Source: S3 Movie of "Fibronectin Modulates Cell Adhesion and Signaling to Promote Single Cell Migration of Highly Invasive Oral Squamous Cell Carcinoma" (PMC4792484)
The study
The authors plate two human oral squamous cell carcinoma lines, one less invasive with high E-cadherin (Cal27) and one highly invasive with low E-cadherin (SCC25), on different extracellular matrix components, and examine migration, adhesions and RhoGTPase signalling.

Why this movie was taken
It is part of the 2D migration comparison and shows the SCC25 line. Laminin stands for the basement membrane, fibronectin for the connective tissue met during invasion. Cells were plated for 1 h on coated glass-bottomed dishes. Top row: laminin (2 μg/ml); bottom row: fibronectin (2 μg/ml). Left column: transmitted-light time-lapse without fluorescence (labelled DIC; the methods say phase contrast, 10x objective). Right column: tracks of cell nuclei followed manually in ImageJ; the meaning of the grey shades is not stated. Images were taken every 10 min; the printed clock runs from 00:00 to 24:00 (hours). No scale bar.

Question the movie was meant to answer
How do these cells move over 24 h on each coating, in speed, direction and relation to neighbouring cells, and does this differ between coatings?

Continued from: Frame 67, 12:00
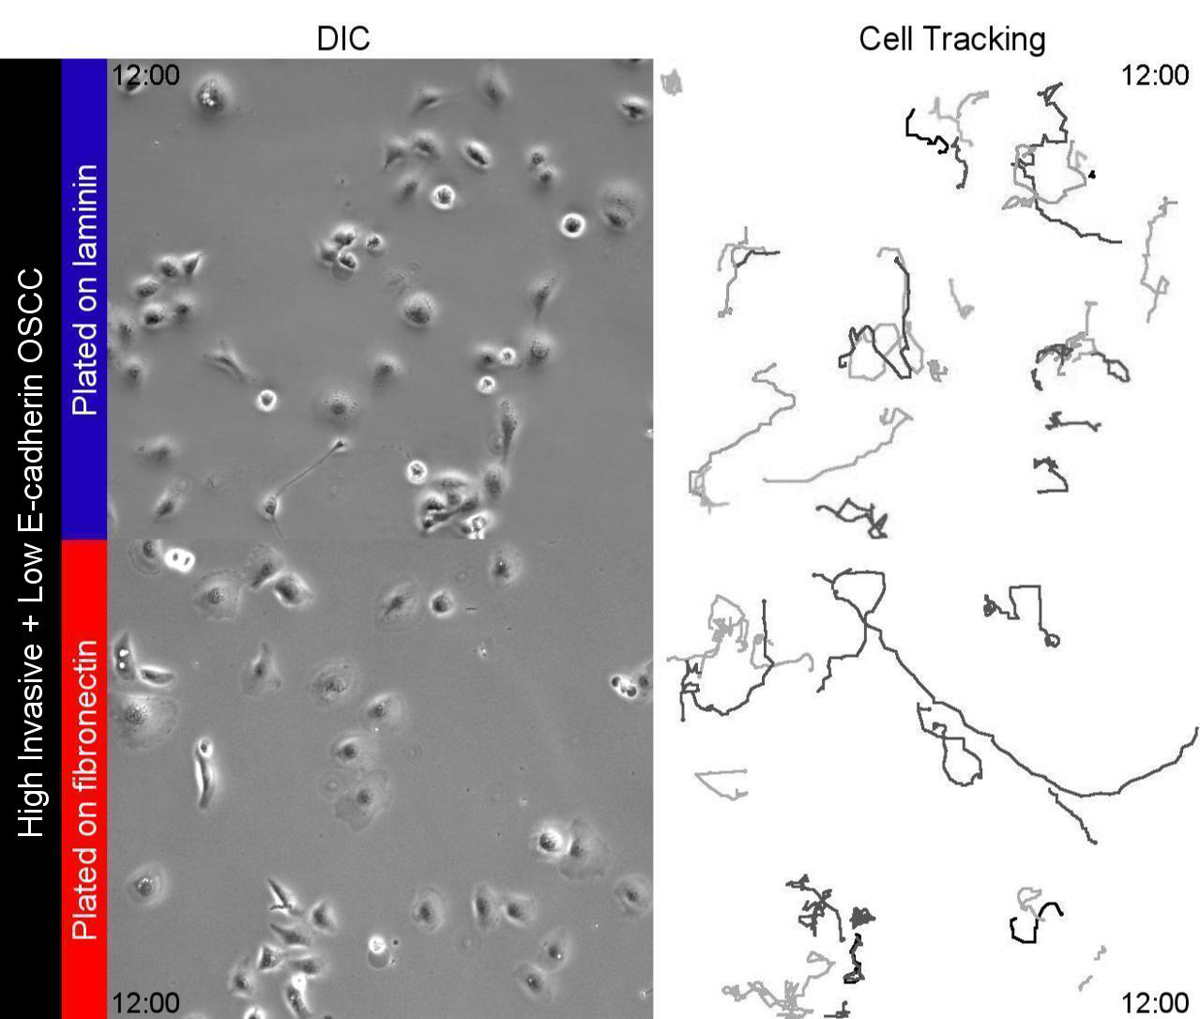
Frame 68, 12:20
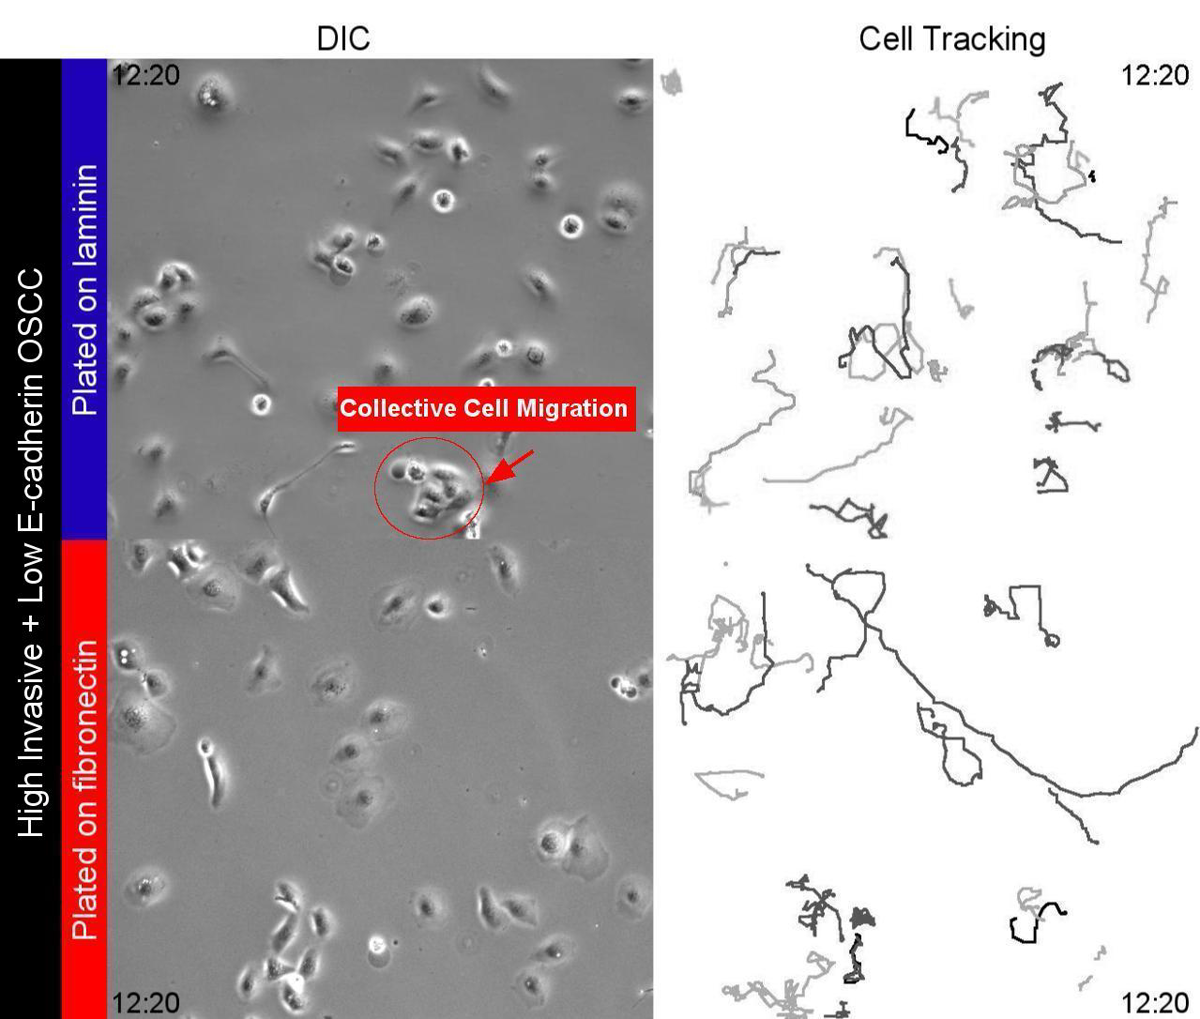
Several SCC25 cells on laminin are shifting as a group, and the authors mark this cluster as collective migration. About five packed cells move roughly a third of a cell width in the same direction and largely keep their arrangement, continuing the inward advance of their shared front. The blebbed sphere just ahead of them stays put, so this is not stage drift. Low E-cadherin therefore does not rule out coordinated movement. Residual E-cadherin or another cadherin may couple the cells, though crowding and shared matrix cues could also align them.

The sphere, the same cell that collapsed hours earlier, inflates a smooth, clear bleb as the cluster reaches it, probably where membrane has detached from the cortex, as in dying cells.

Also on laminin, a spindle lengthens a thin process toward a round neighbour while its body hardly moves, a second case of protrusion without travel. The forked cell likewise stays stretched.

On fibronectin, the new doublet is already flattening, and no comparable group movement is evident.

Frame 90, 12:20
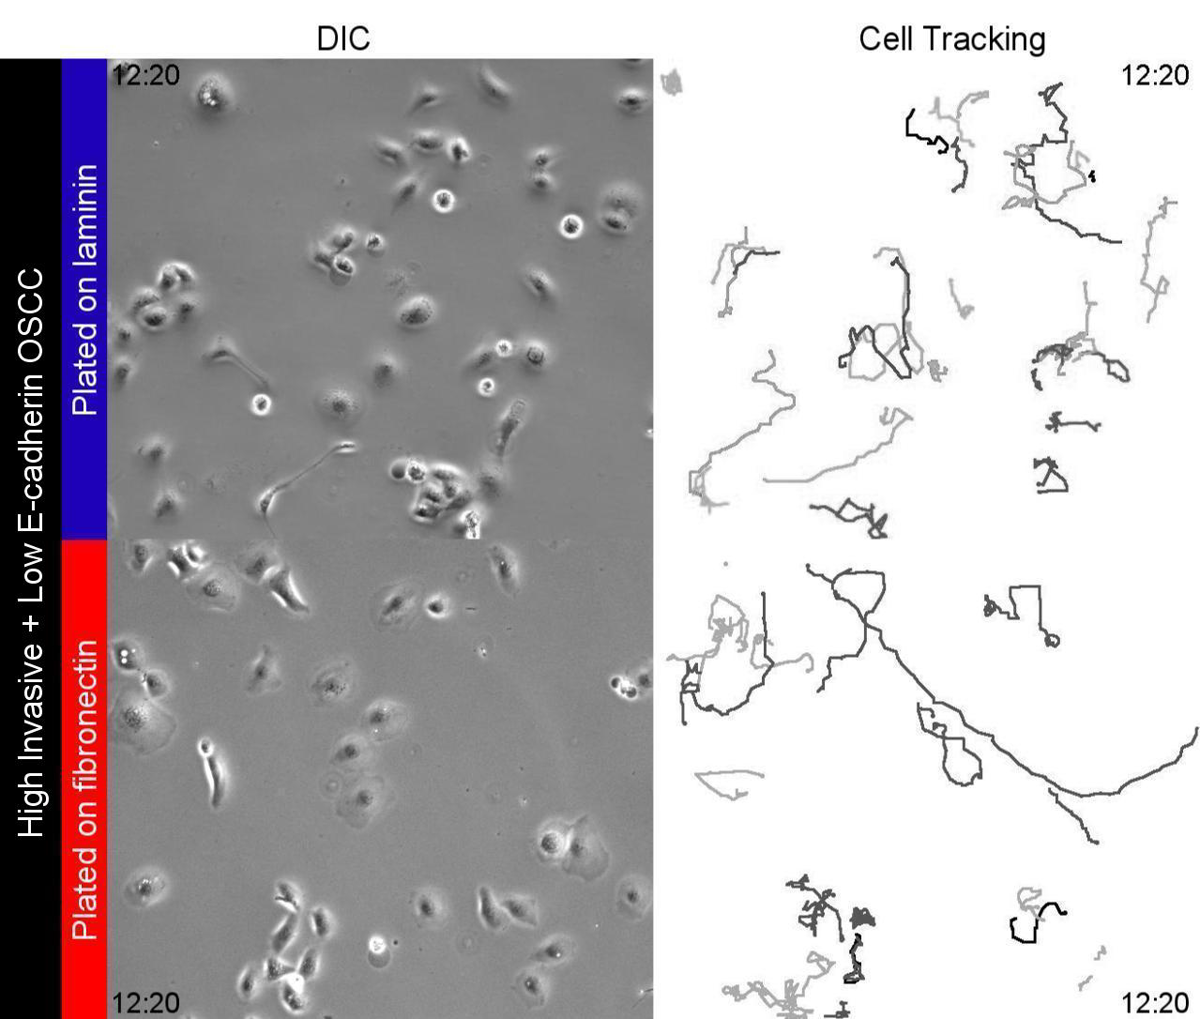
The SCC25 cells have not changed, because the clock is still at 12:20 and the movie was only paused to mark the cluster. No migration, division or death can be read from this interval, and the tracks are identical.

With the marking gone, the laminin cells around the cluster can be compared with it. The cluster's members are packed edge to edge, while a broadly spread cell with a central nucleus and an elongated cell lie separately nearby, and another cell sits close against the cluster's flank. Cells on the same coating, at the same time, are therefore both solitary and grouped, so laminin alone does not dictate cohesion. Local density, recent divisions and whatever residual adhesion these low E-cadherin cells keep probably decide which cells join. Whether the group holds together as it moves, or sheds single cells, still has to be shown by later frames.

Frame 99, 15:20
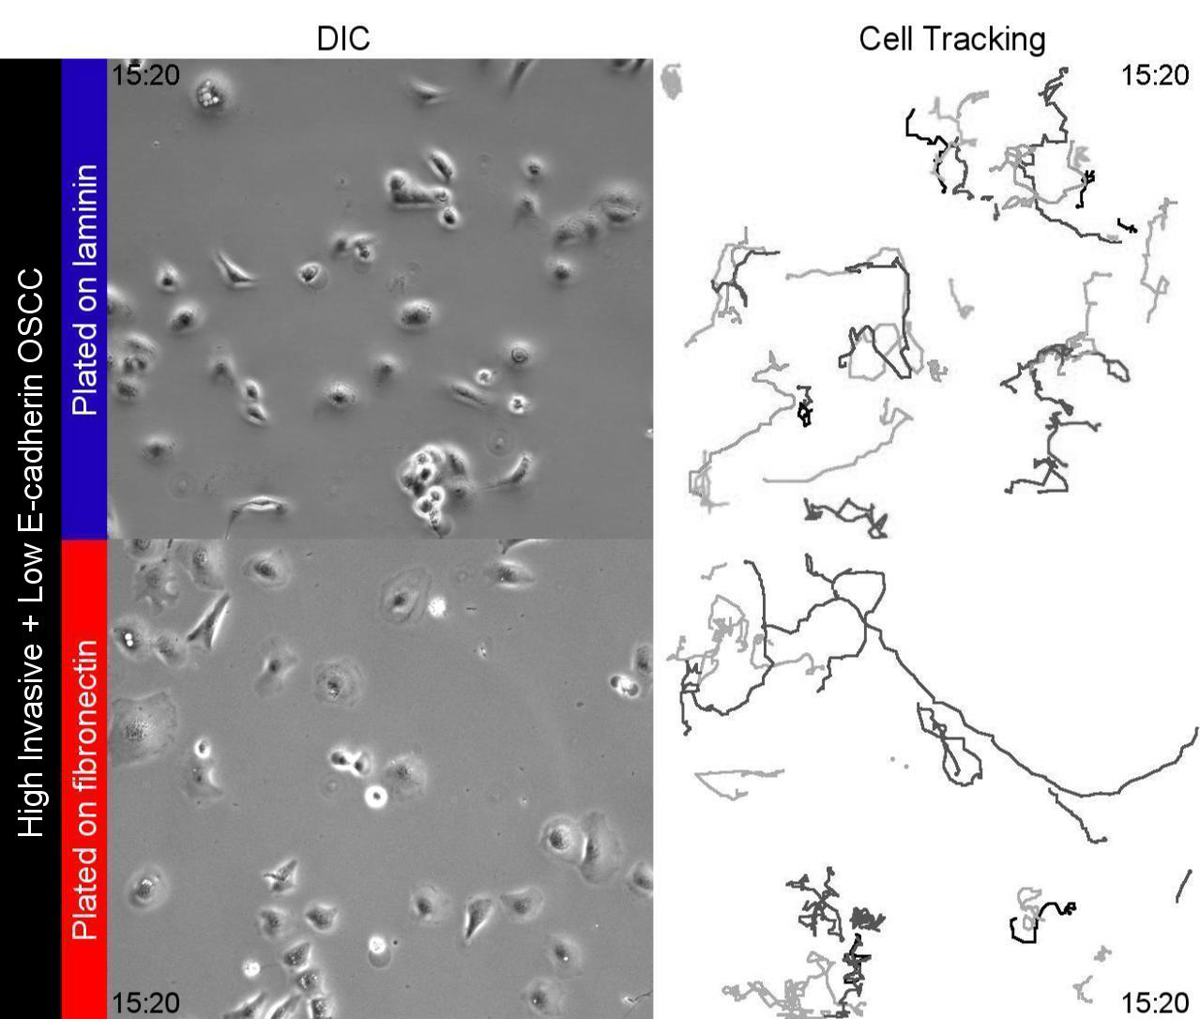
SCC25 groups on laminin now go different ways. The marked cluster keeps advancing until about 14:00, by nearly one more cell width and carrying the dead sphere along, then stalls and stays packed, tall and bright. Elsewhere, three cells and the daughters of a fourth link end to end by 14:20 and begin drawing into a compact group, whereas another chain loosens and a further group releases an elongated cell that crawls into open substrate. Contact therefore does not commit these cells to collective travel. Weak junctions probably yield when one cell's traction exceeds its neighbours' hold.

The forked laminin cell reels in its long process. The far end thickens at 13:00, as if cytoplasm had flowed into it, and by 14:00 the two ends have met nearer the original body, so the tip yields more than the rear, probably because myosin overpowers its adhesions. The cell then stretches along a new axis.

On fibronectin, the persistent crescent pulls off its neighbour after 13:00, turns and travels alone at about half its earlier pace, becoming a spindle. Mitosis continues on both coatings: a laminin doublet from 12:40 still touches while respreading, and a fibronectin cell round at 14:00 is a doublet by 15:00, with a neighbour rounding beside it.

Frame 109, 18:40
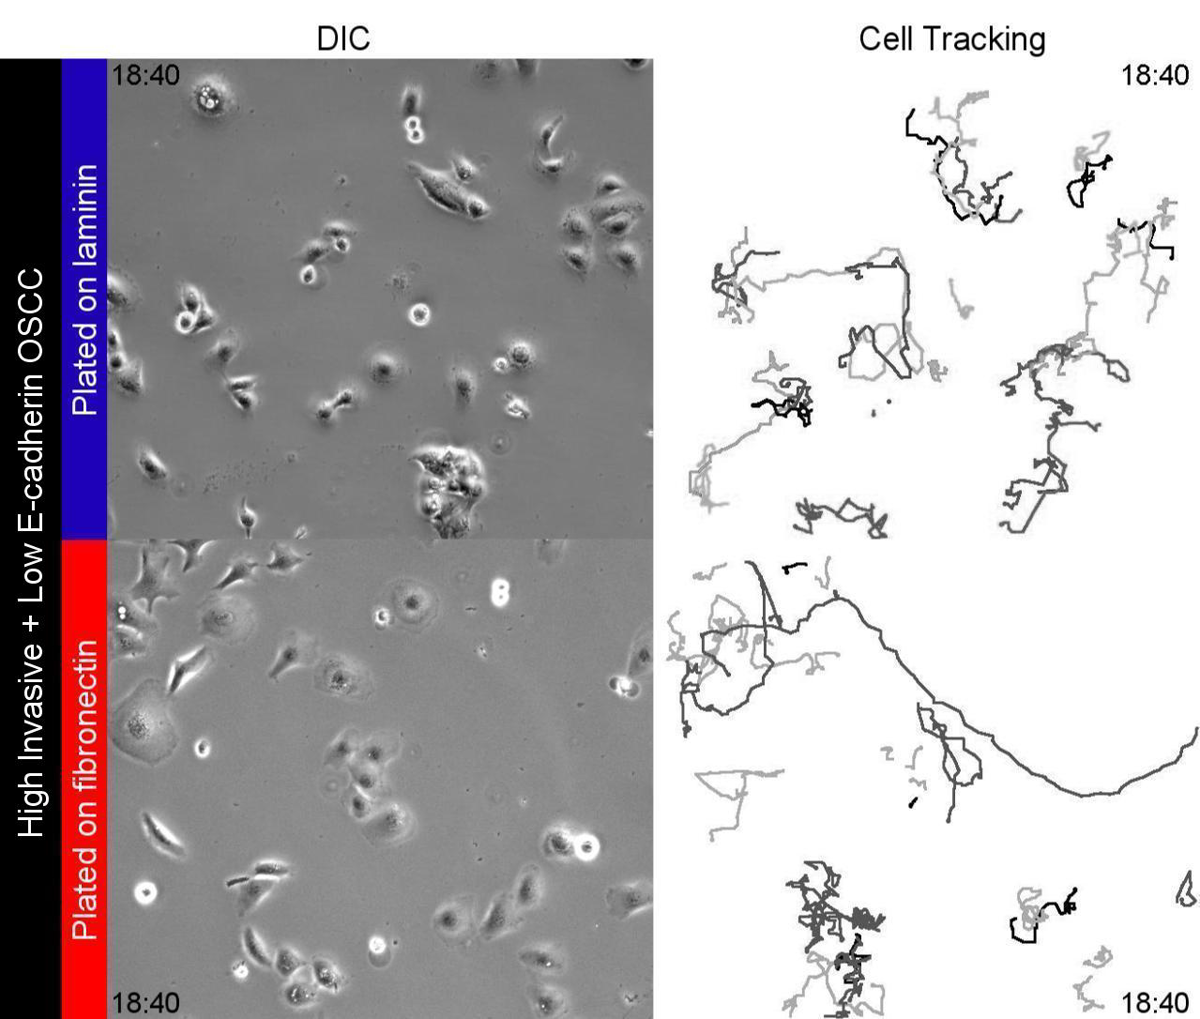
SCC25 cells on laminin now gain group members by capture as well as division. An elongated cell beside the marked cluster branches, crawls to its flank by 17:00 and merges into it; the cluster flattens and changes shape but hardly travels. The smaller group formed from a chain closes into a compact sheet and shifts by more than a cell width over three hours, its tracks running side by side, a second case of joint movement. Probably residual adhesion lets neighbours share traction.

On fibronectin, a crescent leaves its small round neighbour and travels broadside alone. The central group arises largely from two rounded cells whose daughters flatten and stay adjacent, so closeness there need not mean cohesion. Yet one spread pair has stayed pressed together since about 03:20, and when one partner rounds up at 18:40 it remains against the other.

Mitosis interrupts crawling on both coatings. One fibronectin cell rounds by 16:00, divides by 16:40 and its daughters then separate, whereas another stays round from 16:40 before dividing by 18:20. One laminin cell remains round from 17:00, perhaps delayed in mitosis. Several tracks disappear on both coatings, some just as the tracked cell rounds up, so displayed paths no longer total all travel.

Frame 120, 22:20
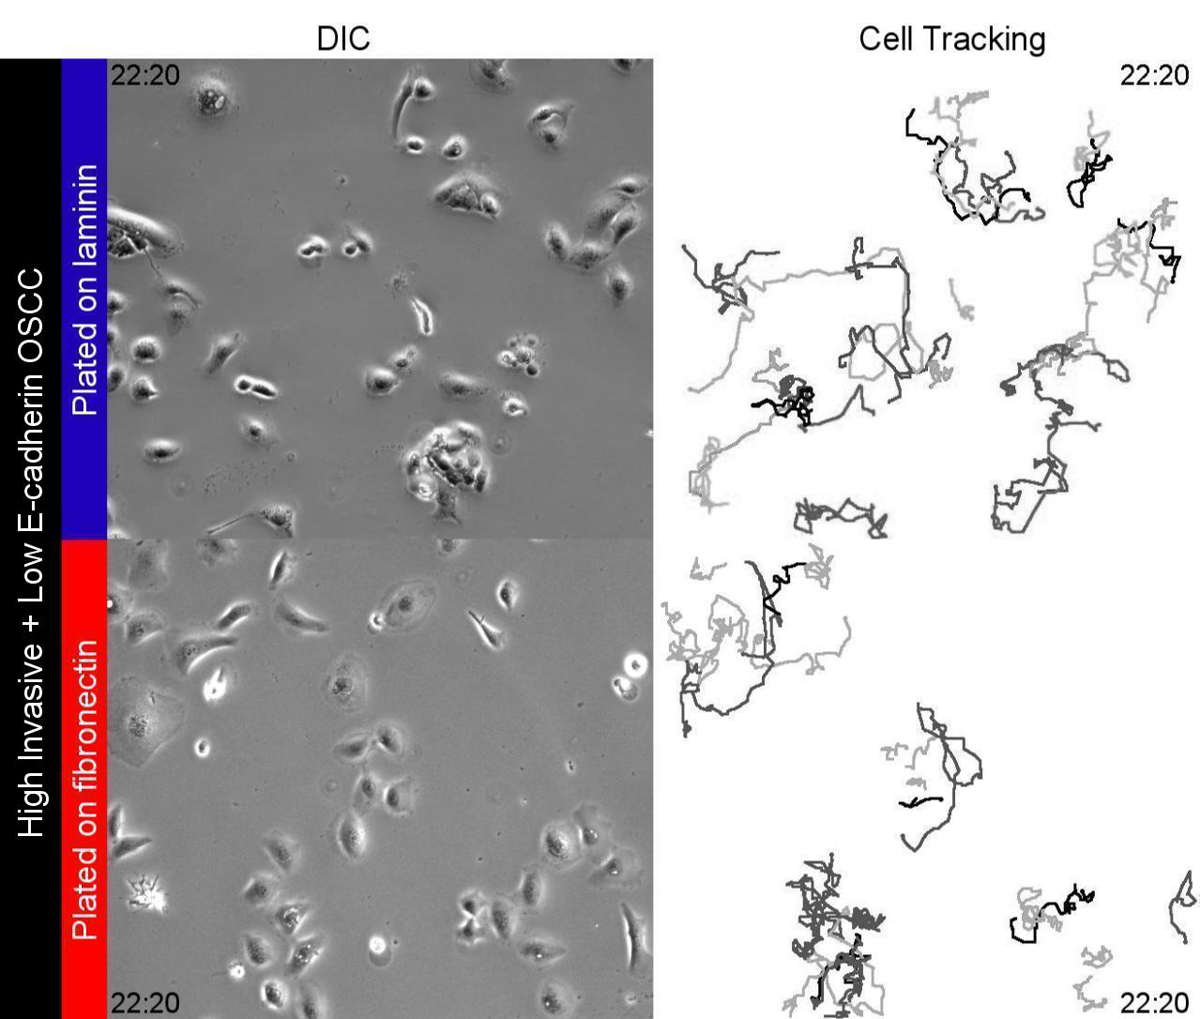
SCC25 groups now contrast between coatings in size more than in whether contacts last. On fibronectin, the central group opens into two sister pairs and a lone cell. One pair stays joined by a narrow bridge over seven hours after dividing; the other shows a gap only at 22:20. The bridge may be an uncut midbody or a retained junction. In the long-lived spread pair, the rounded partner divides by 19:00 and one daughter respreads against the old neighbour. On laminin, the marked cluster stays compact, almost without net travel, while another packed group enters at the field edge behind a smooth shared front. It takes in the nearest cells of a neighbouring chain, leaving two cells joined to it by a strand, so that contact probably yields gradually under traction.

The fibronectin doublet takes about two hours to respread, then its daughters separate as spindles. On laminin, the long-rounded cell, one of the footprint makers, blebs from 19:20, then becomes an X and a bright, narrow spindle without clear daughters, so mitotic slippage, failed cytokinesis or death is possible.

A laminin cell breaks into blebs, and a long-round fibronectin cell blebs then turns spiky, both probably dying. The persistent fibronectin crescent rounds up at 19:20, well inside the field, and divides by 22:00; its track vanishes as it rounds, so the remaining traces understate travel there.

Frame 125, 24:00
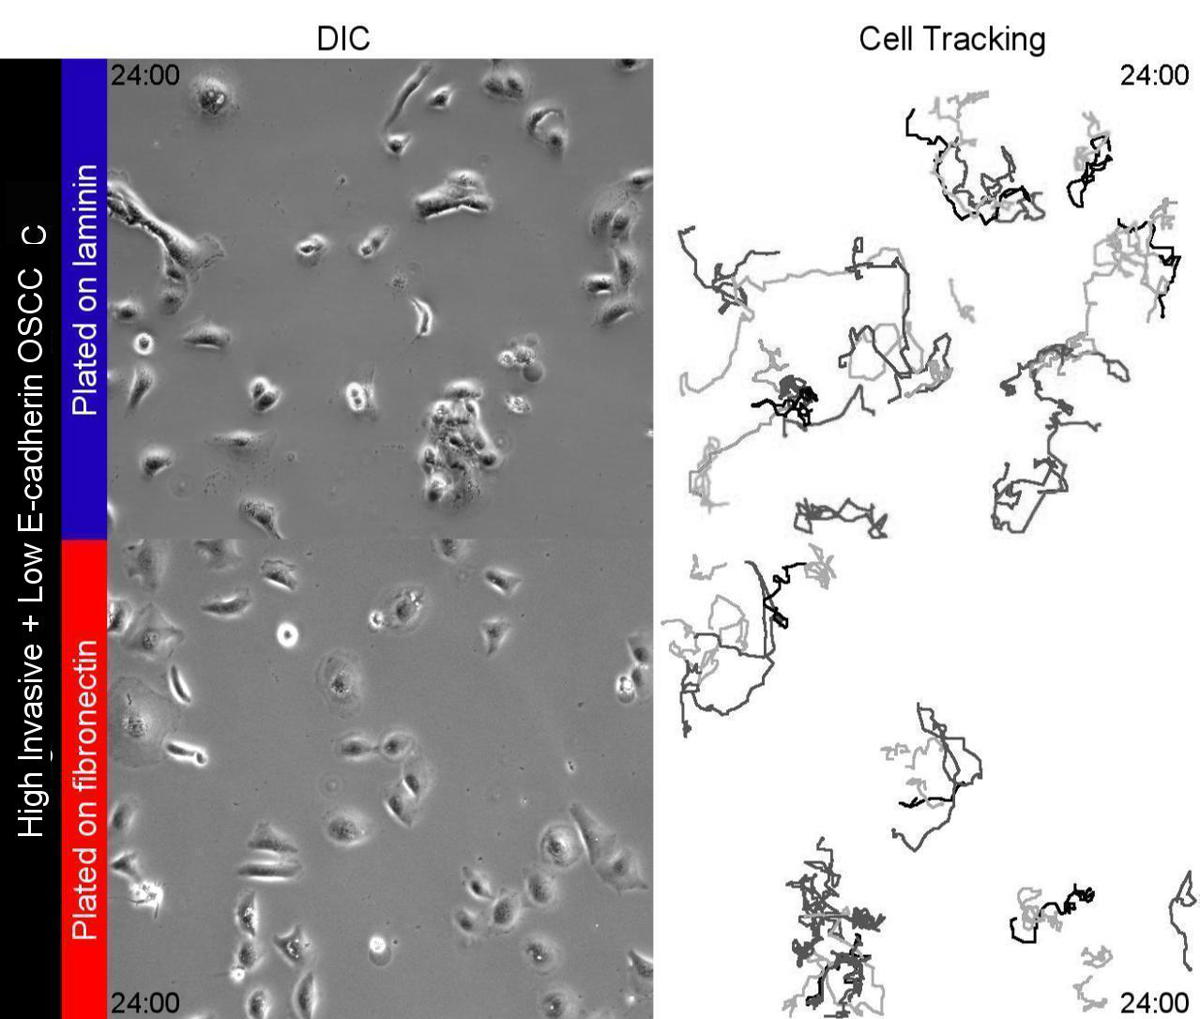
SCC25 cells on laminin end the day with their clearest multicellular protrusion. The packed group at the field edge pulls out into a strand led by a broad, flat lamella, probably Rac-driven, with neighbours trailing behind it. By 23:20 it meets the two cells it had been joined to by a thin strand, so the loosening I read earlier was not final. The marked cluster also captures a cell, which reaches its flank by 23:20 and caps it by 24:00, yet the cluster itself mainly lengthens.

On fibronectin, both central sister pairs end in contact: one keeps its narrow bridge about nine hours after dividing, and the other touches again by 23:00. The long-lived spread pair also persists through one daughter. Contacts there can last, but they join two or three cells and build no packed group, while several spindles shorten into compact shapes. One elongated cell suddenly rounds up by 24:00, probably for mitosis, and its track vanishes at once, as the persistent crescent's did. On laminin a rounded cell becomes a doublet.

Overall, laminin favours larger packed groups in this field, while fibronectin cells travel singly or rest in small contacts. Typical tracked steps are about equal; the longest since 12:00 are somewhat longer on laminin, but one field per coating cannot establish a speed difference.

